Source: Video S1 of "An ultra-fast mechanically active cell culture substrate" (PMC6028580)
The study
The authors build a cell stretcher from a thin transparent silicone membrane (30 µm) with stretchable carbon-elastomer electrodes on both faces. Several kilovolts across the electrodes squeeze the membrane and deform it. Cells grow on the fibronectin-coated membrane; the central gap between electrodes is the test region.

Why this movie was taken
To document the device in use with cells on it, in light microscopy without fluorescent markers. It has three clips plus title cards. Clip 1: high-speed camera, 3 kV voltage step, played 1,000x slower than real; a printed clock (ms) and a Voltage label give time and drive state. Clip 2: a programmed strain profile modelled on heart muscle. Clip 3: real time, apparently at higher magnification (its description is cut short). Black blocks are electrodes; the bright gap between them was designed about 1.5 mm wide and 0.5 mm high at rest. Cells are probably primary human bronchial smooth muscle cells (not stated for each clip). No scale bar in the frame seen.

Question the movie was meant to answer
How do the membrane and the cells on it move when voltage is applied, where, and over what time?

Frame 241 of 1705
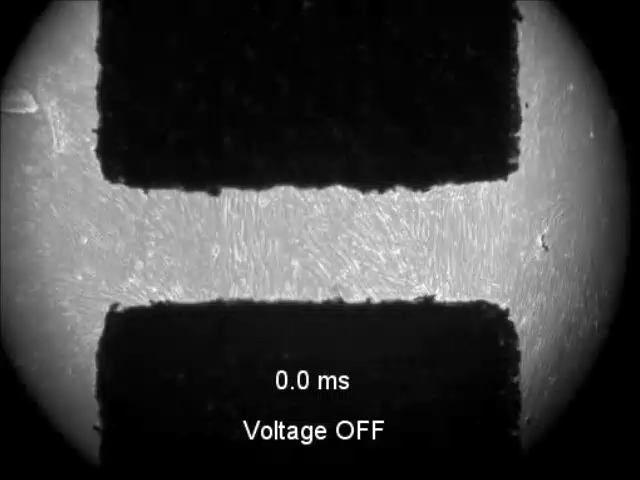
Spindle-shaped adherent cells, probably human bronchial smooth muscle, lie on a fibronectin-coated silicone membrane that can act as an artificial muscle. In such cells, integrins generally bind the fibronectin and link it through focal adhesions to contractile actin stress fibres, so a strain in the membrane should reach the cytoskeleton directly. In the airway, smooth muscle is stretched by every breath. Here, opposite charges on the two electrode faces attract and squeeze the nearly incompressible silicone thinner, so the electrode areas spread sideways and load the passive membrane in the gap. The movie asks how the gap deforms, how quickly, and whether the cells follow without slipping or detaching.

At 0.0 ms the voltage is off, so this is the rest reference. The cells have spread and packed closely into locally aligned patches: many run from one electrode toward the other, while a domain near mid-gap lies obliquely. Neighbour contact guidance probably produces such order, though earlier stretching cannot be excluded. Because the cells point in different directions, the same membrane strain could lengthen some and shorten others. Individual cells are harder to resolve toward the left of the gap, and any over the opaque electrodes are hidden. Stress fibres and adhesions are unlabelled, so only cell shape and position can be followed.

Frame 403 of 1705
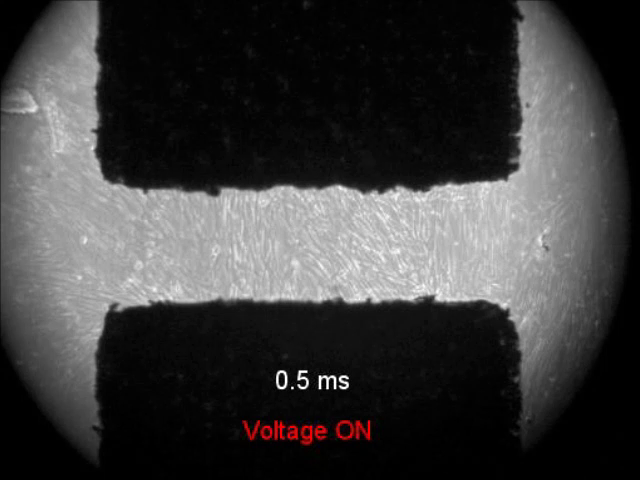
The cell layer stays at rest until the drive comes on at the end of this interval, when the membrane takes the first small part of its stretch. Up to 0.4 ms the gap keeps its outline, and the aligned and oblique cell patches stay in register with landmarks on the electrode edges, which gives a very stable baseline. In the first view labelled voltage on, at 0.5 ms, cells at both ends have already shifted outward by about 0.1% of the gap length while mid-gap cells have not moved, a strain of only about 0.25–0.3%.

That is far too little to change cell shape visibly, but its direction already marks it as stretch. Cells near both ends of the gap lose some fine contrast in the same view while mid-gap cells stay sharp, which fits motion during the exposure better than a focus shift. Charge probably still has to build up on the resistive carbon electrodes, and the squeezed silicone has to overcome inertia and viscous drag, before the gap moves much. Half a millisecond is also far too short for smooth muscle to contract through calcium and myosin, so this first motion should be passive.

Cells left of the gap, hard to resolve earlier, now also appear as elongated, locally aligned spindles.

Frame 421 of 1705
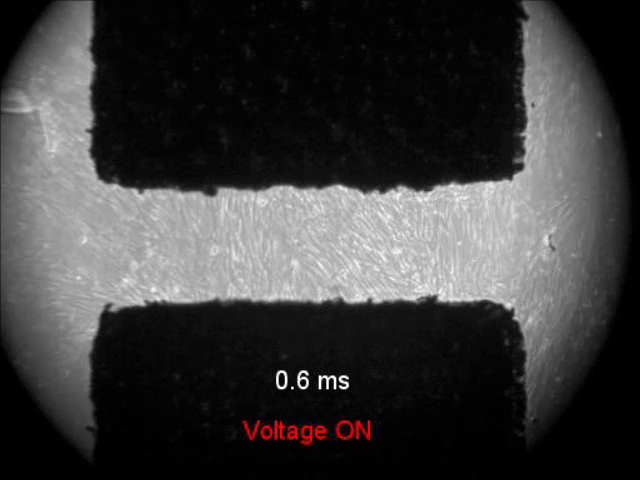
The membrane takes most of its stretch and carries the cells with it: both electrodes widen along the gap's long axis, pulling the passive silicone between them from each end. The electrodes gain nearly 3% in width between the 0.5 and 0.6 ms views, an average strain rate of roughly 260 per second, and cell positions give the same strain. The gap's height does not measurably change, so the strain so far is close to uniaxial. Any lag from charging or inertia therefore fits within about 0.1 ms.

Cells near mid-gap hardly move, while those toward the ends shift outward, as expected if they ride a stretching sheet. They keep their neighbours, with no visible slip or detachment. Calcium signalling and myosin are far too slow for this, so the cells are being strained passively. Those running from electrode to electrode lie across the stretch and should widen rather than lengthen; oblique ones should shear slightly. Fibronectin-bound integrins probably transmit the pull. Left of the gap, cell detail smears, probably from motion during exposure.

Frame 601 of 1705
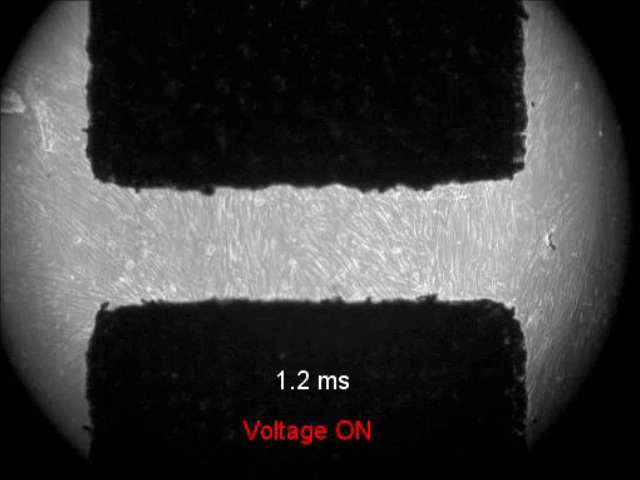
The membrane finishes most of its stretch and then swings sideways as a whole, taking the cells with it. Strain along the gap rises from about 2.9% at 0.6 ms to about 3.6% at 0.7 ms and 3.8% by 1.0 ms, so roughly nine-tenths of the held value is reached within 0.2 ms of switch-on and a slower tail follows, probably from remaining charging or viscoelastic creep in the silicone.

On top of this stretch, the sheet shifts bodily toward the left end of the gap. By 0.8–0.9 ms cells at mid-gap have moved about 1% of the gap length that way, and cells at the right end have given back some 40% of their outward travel. By 1.1 ms the sheet has swung most of the way back, and it turns again by 1.2 ms. Cells and both electrode ends share this motion while the lit field stays put, so it is probably damped ringing of the membrane after the sudden load, not stretch and not a cell response.

Neighbours stay together through the swing, with no visible slip or detachment. Cell detail beyond the left end sharpens as motion slows, supporting motion blur earlier. Gap height is unchanged, so strain stays along the gap. Mechanosensitive channels can open within milliseconds in other cells, but nothing here reports that.

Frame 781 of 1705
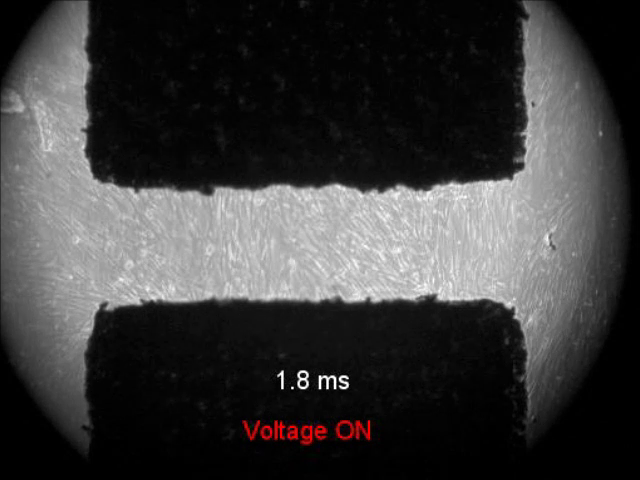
The membrane holds its stretch under sustained voltage while a smaller sideways swing dies away, and the cells ride along. Between 1.2 and 1.4–1.5 ms the whole sheet shifts toward the left end of the gap by about 0.3% of the gap length, then most of the way back by 1.8 ms, with right-hand and left-hand cells moving the same way. This second swing is about a third the size of the first and comes roughly 0.6 ms after it, which fits lightly damped ringing of the whole membrane; comparing only the two ends of the interval would hide it.

The stretch itself hardly rings. It rises slowly from about 3.8% to 4.0%, probably residual viscoelastic creep in the silicone or slow final charging.

The cells keep their neighbours and their orientation, without visible rounding or slip, so the adhesions appear to hold the load at this resolution. Stress fibres and their crosslinkers could already be relaxing some tension, but cell shape does not reveal it, and active contraction or realignment would take far longer.

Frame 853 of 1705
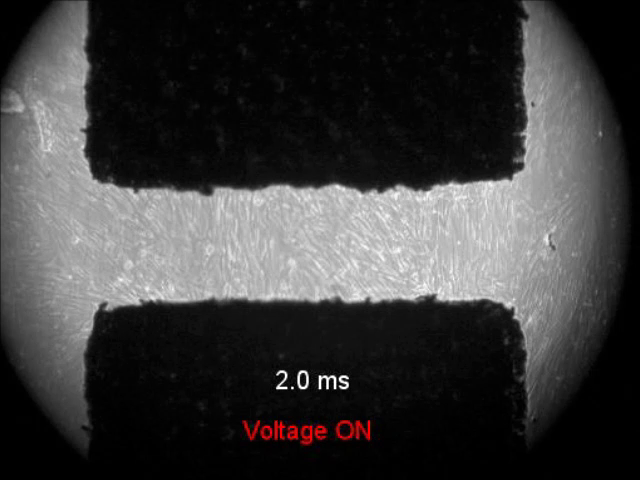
The membrane and its cells stay at full stretch from 1.8 to 2.0 ms, with the voltage still on. Strain along the gap is steady at just over 4%, while the whole sheet, cells and electrodes together, shifts toward the left end of the gap by only about 0.1% of the gap length, probably the next and still smaller swing of the membrane. This interval alone gives no clear sign of continuing creep, though 0.2 ms is too short to exclude slow creep in the silicone.

A steady hold probably means that the electrostatic squeeze is now balanced by the silicone's elastic resistance. The cells running between the electrodes and the oblique patch at mid-gap keep their positions relative to one another and to the electrode edges, so their attachments show no delayed slip under the sustained load. Whether tension inside the cells is relaxing cannot be seen without a force or cytoskeletal reporter. Recovery is also untested until the voltage is switched off.

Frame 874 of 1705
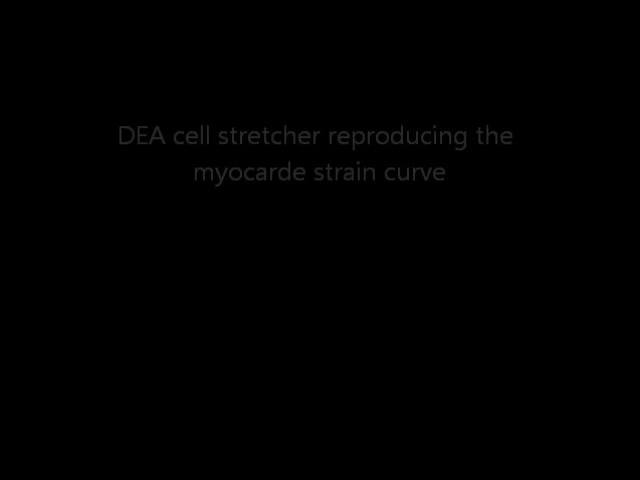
The cells end the voltage-step clip still stretched. The clock stays at 2.0 ms with the voltage on, and cells and electrode edges stay in place, so this is probably a held last frame and adds no evidence about holding or creep. The voltage never goes off in the clip, so it cannot tell us whether the membrane and cells spring back as fast as they stretched.

A title card now introduces the second test, in which the device is to reproduce the strain curve of heart muscle; no cells are visible yet. In a beating heart, the myocardium shortens over a few hundred milliseconds, re-lengthens quickly in early filling, often pauses, then is stretched slightly more by atrial contraction. The roughly 0.4 ms step response is far faster than any of these phases, so the membrane should be able to follow them, provided its unloading is similarly fast. The cells would still be passengers, following an imposed rhythm rather than beating.

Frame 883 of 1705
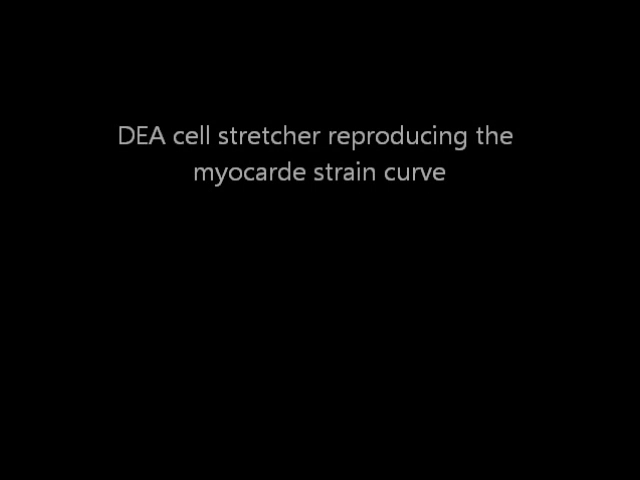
The cells and membrane are out of view over this interval: only the title of the heart-muscle test brightens, so it adds no evidence about strain, recovery or attachment.

One constraint is worth having in mind before the cells return. The electrostatic squeeze depends on the square of the voltage, so this actuator can thin and spread its electrode areas but cannot actively shorten them. The shortening phase of a myocardial strain curve would therefore probably have to come from lowering the voltage and letting the silicone recoil elastically, or the curve may be applied inverted, as stretch. Either way the next clip should show unloading, which the voltage step never did, and whether the cells return with the membrane to the same positions on each cycle.

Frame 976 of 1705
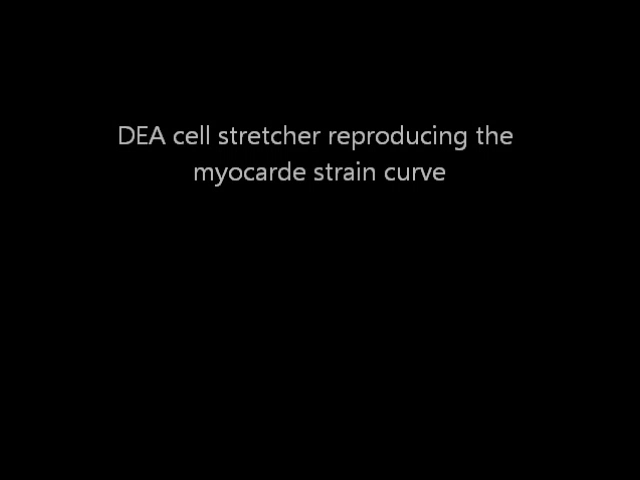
The cells and membrane stay out of view: only the heart-muscle title is shown, now starting to fade, so nothing is learned about strain, recovery or attachment.

The change of timescale does affect how the next clip should be read. The voltage step ended within 2 ms, too soon for any active cell response. If the heart-muscle profile runs at a heart-like rate, each cycle would last about a second. In smooth muscle generally, calcium entry and myosin light-chain phosphorylation develop over seconds, so a few cycles could begin to engage contraction, while reorientation of stress fibres in cyclically stretched cells usually takes hours. Motion locked to the imposed waveform would therefore still point to passive carriage by the membrane. A gradual change in cell shape relative to neighbours, not reversed at each unloading, would instead suggest active contraction or slipping adhesions.

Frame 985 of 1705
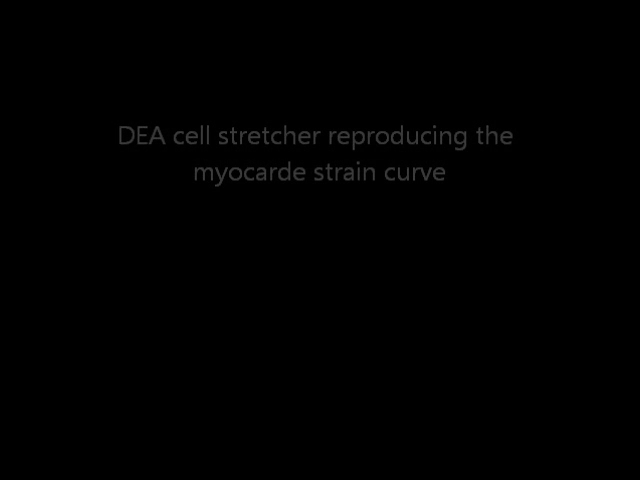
The cells and membrane are still out of view while the heart-muscle title fades almost to black, so this interval adds nothing about strain, recovery or attachment. The cells' state between the clips is also unknown: the voltage-step clip ended with them stretched, and the next may show a different region, device or culture. Its first clear view therefore needs to serve as its own rest reference, rather than being compared with the held stretch.

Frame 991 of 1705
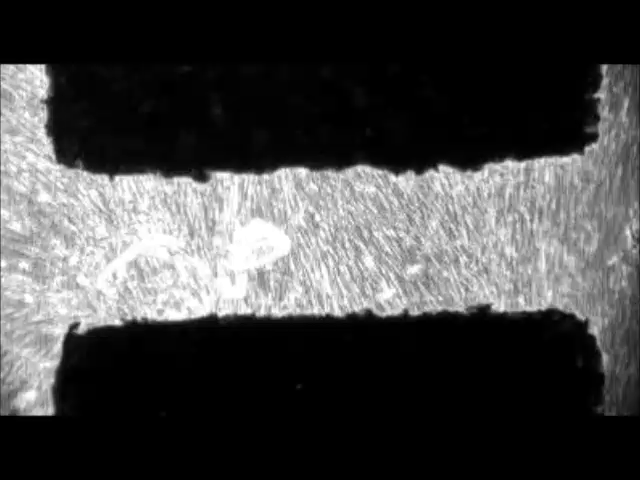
The cells return to view as a dense, nearly continuous layer of spindles. A single view cannot show whether the membrane is moving, and no clock or voltage label is visible, so my plan to treat this as a rest reference was too strong: the membrane could be anywhere in its programmed cycle, making this only a starting position.

Within the gap, most cells run from one electrode toward the other, upright near the right end and more oblique at mid-gap, while those beyond the left end fan out along the gap's axis. If strain again acts along the gap, most gap cells should be loaded across their width. In other work, human airway smooth muscle cells cyclically stretched along one axis turned nearly perpendicular to it within 1–2 h (PMC3195692), but contact guidance could also produce this order.

A very bright arc and clump in the left half may be piled-up cells, a lifted patch or debris; they do not show that stretching caused detachment.

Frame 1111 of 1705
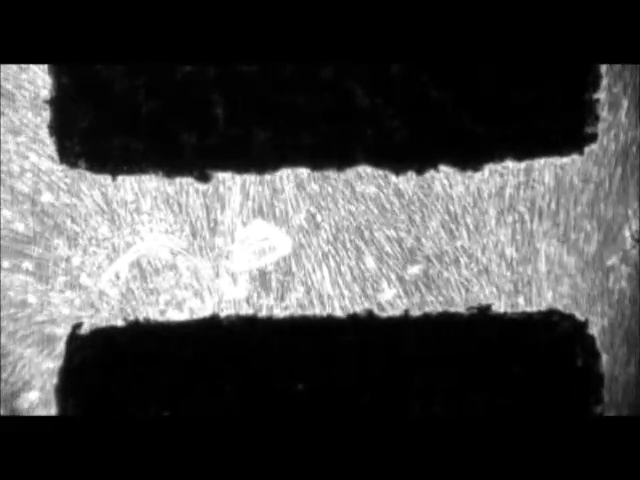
The membrane now cycles the cells through stretch and release, four times, with nearly identical results. Each cycle of about 30 movie frames has one main pulse that fills a little under half of it: the cell layer lengthens along the gap by about 9–9.5% over its plateau, then releases and briefly drops about 1% below the plateau, shows a small second bump of about 0.7% and settles before the next pulse. This is the first unloading seen. As voltage presumably falls, the silicone probably springs back elastically; the dip below the plateau suggests that the plateau itself is held slightly stretched by some voltage.

Both ends move outward, and cells between them shift in proportion to their distance from a nearly still point right of mid-gap. Gap height rises by only 1–2%, late in the pulse, so cells running from electrode to electrode are mainly widened and oblique ones tilted. Cells return to the same positions with the same neighbours, which argues for firm adhesion and passive carriage rather than contraction. The bright arc and clump follow the sheet too, so loose debris is unlikely.

Light leaks through the electrode ends on both sides near peak stretch, probably because the carbon layer thins or opens reversibly. The pulse, dip, bump and plateau resemble an inverted heart-muscle strain curve in outline, but with no reference trace or clock the match and the rate cannot be scored.

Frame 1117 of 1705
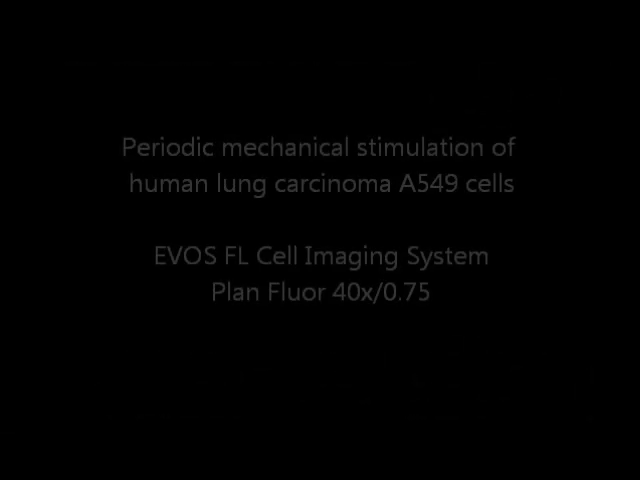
The smooth-muscle-like layer leaves view just after its fourth release, at the low point of the cycle, so no peak stretch was left unrecovered. A title names a different passenger for the third test: human lung carcinoma A549 cells under periodic stretch, through a 40x/0.75 objective. No cells are visible yet, so nothing is added about their strain or attachment. My working identification of bronchial smooth muscle should not extend to this clip; for the spindle-shaped layers in the first two, it remains an inference.

A549 cells derive from a lung adenocarcinoma and are widely used as a model of alveolar epithelium, which breathing stretches in life. They typically spread as broader cells, without the long shared axis of the spindles, and in groups load can pass through cell contacts as well as integrins. At 40x, shape change within single cells, perhaps nuclei, may become measurable. The smaller field also makes carriage by the sheet look larger, so true strain must be read from changing distances within and between cells, and blur may only mean lost focus.

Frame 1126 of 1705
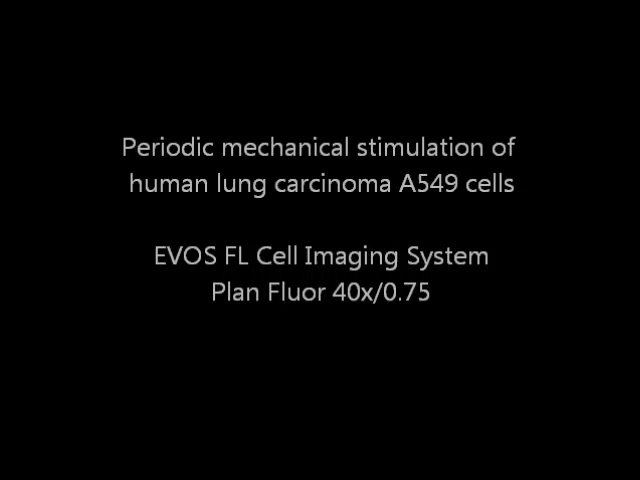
The A549 cells are still out of view while the title of the periodic-stretch test brightens, so this interval adds nothing about strain, recovery or attachment.

The second clip does suggest what to expect when they appear. If this device also stretches by about 10%, an A549 cell perhaps 20 µm across would lengthen by only about 2 µm per cycle, whereas a cell half a millimetre from mid-gap would be carried about 50 µm, more than twice its own width. Large to-and-fro travel would therefore mostly be transport by the membrane, and the strain the cell itself feels would show as a small change in its length or its spacing from neighbours. If attached cells lengthen along the stretch and recover in step with each release, their adhesions are probably passing the strain on. If they travel without changing shape, local strain may be low, or the adhesions may be passing on little of it.

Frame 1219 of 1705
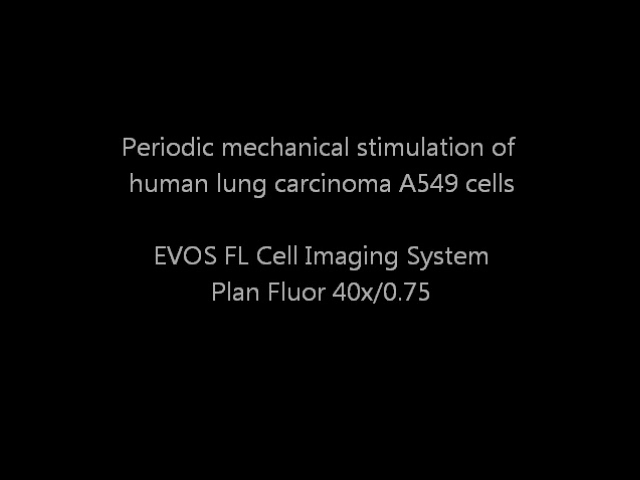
The A549 cells are still out of view: only the title of the periodic-stretch test is shown, now starting to fade, so nothing is learned about strain, recovery or attachment.

One further distinction will matter when they appear. A stretched membrane loads an adherent cell from below, through its adhesions, so strain need not be the same throughout the cell. In many adherent cells the nucleus is stiffer than the surrounding cytoplasm and sits above the adhesions, coupled to them by the cytoskeleton, so it often deforms less than the spread edge. If the A549 cells' outlines lengthen with each stretch while any visible nuclei change little, that would probably reflect this difference in stiffness rather than slipping adhesions. Slip would instead show as a cell edge shifting against marks fixed in the membrane and failing to return on release.

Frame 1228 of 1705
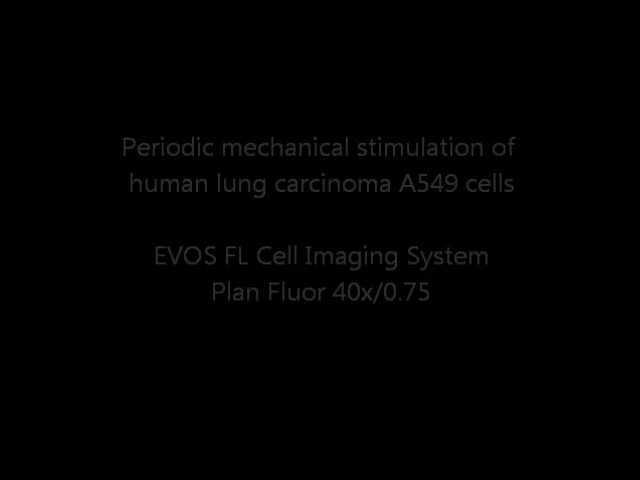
The A549 cells are still out of view while the title of the periodic-stretch test fades almost to black, so this interval adds nothing about strain, recovery or attachment.

When the cells appear, their first view may fall anywhere in the stretch cycle, so only a repeated turning point in their motion can serve as a working rest state. At 40x the field probably covers only a few tenths of a millimetre, less than the gap's length, so the electrode edges used as landmarks so far may be missing. Without them or other marks fixed in the silicone, cells that keep their spacing through each cycle would show that they hold together as a group, but could not by themselves rule out a small shared slip over the membrane.

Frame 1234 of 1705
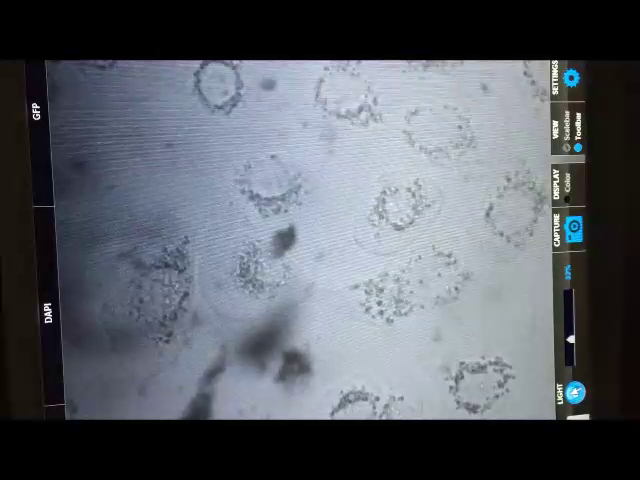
The A549 cells come into view, with no stretch yet to judge: this is their first clear view, so it gives a starting position at an unknown phase of the cycle. Each cell gathers dark granules in a ring around a clear centre, probably its nucleus, with a very thin spread margin faintly visible beyond some rings. The granules could be lipid droplets, lysosomes or lamellar bodies, which A549 cells can make; without a label they cannot be told apart.

The cells lack the spindles' shared axis. Their rings look separate, but faint margins could still touch, so load sharing through cell contacts is uncertain. The granule rings offer internal strain markers, mostly for the region around the nucleus.

No electrode edge is visible, as expected. Blurred dark bodies lie outside the focal plane and might mark the membrane. The fine parallel lines are probably from filming the monitor, not stress fibres.

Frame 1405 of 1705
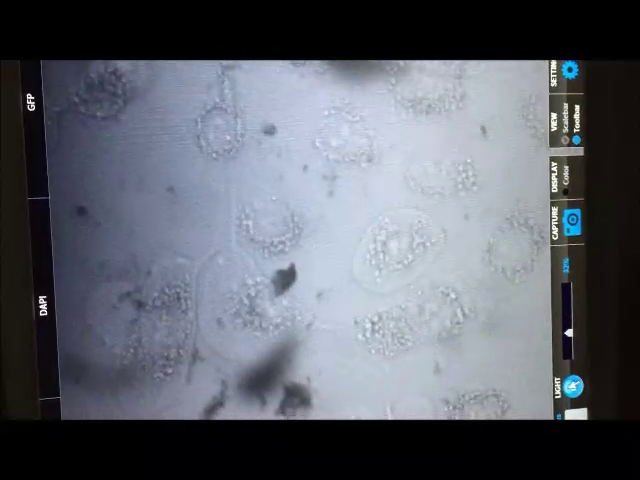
The membrane now stretches the A549 cells periodically and lets them recoil: two releases with one full stretch between them, and a second stretch under way. Cells' spacing along the direction of travel rises and falls by about 9–10%, while their spacing across it hardly changes, so strain is again close to uniaxial. The first view proves to have been near peak stretch. A cycle takes about 100 movie frames; most of each swing is over in about 20, and the last tenth of the travel settles more slowly in both directions, which could be viscoelastic creep or the shape of the drive. Each swing carries a cell more than the width of its granule ring, and cells nearer one end travel farther, so most motion is transport, probably away from a mid-gap point outside the field.

Neighbours and the dark bodies, which probably mark the membrane, stay in register and return together, which argues against slip. The granule fields also shorten along the stretch on release, but only by about 3–6%, roughly half of what the spacing between dark bodies loses. The region around the nucleus is therefore strained, but less than the sheet beneath, as expected if granules sit above the adhesions beside a stiffer nucleus; in stretched MDCK cells the nucleus took about half of the cell's strain (PMC12308074).

A focus change, not tied to stretch phase, brightens the granules and reveals wide, thin margins. Some neighbouring margins adjoin, correcting my impression of separate cells; load sharing through contacts is possible but untested.

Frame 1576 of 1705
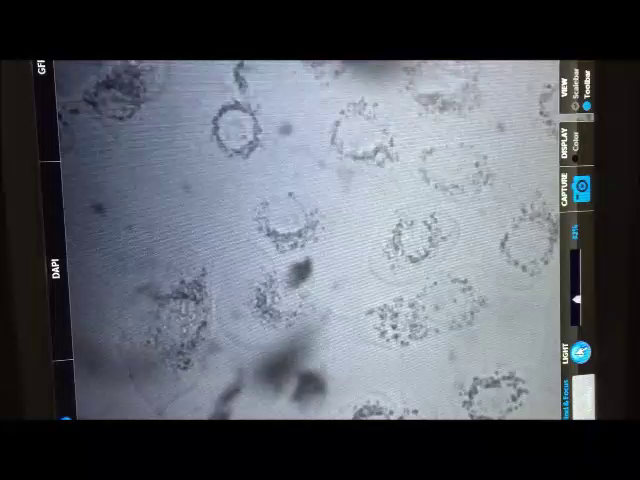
The membrane carries the A549 cells through two more complete releases and, as the voltage presumably falls, leaves them close to their released position. Measured against the fixed software display, which removes the filming camera's own drift, cells return to within about 2% of their travel after each release and reach similar peaks, so neither attachment nor recoil visibly deteriorates. Spacing between the dark bodies grows by roughly 10% at peak, matching the cell-to-cell change. This strengthens the view that these bodies sit on the membrane, and that adhesions carry the cells with it without slip.

The granule fields again shorten on release by only about 3–6%, so the smaller strain around the nucleus recurs from cycle to cycle rather than being one misread view. The granules switch between bright and dark even at similar stretch, again pointing to focus rather than a cell response. Such contrast reversal suits refractile bodies, perhaps lipid droplets or lamellar bodies, but does not identify them. Cells show no visible rounding, retraction or lasting realignment. Such remodelling usually takes much longer.

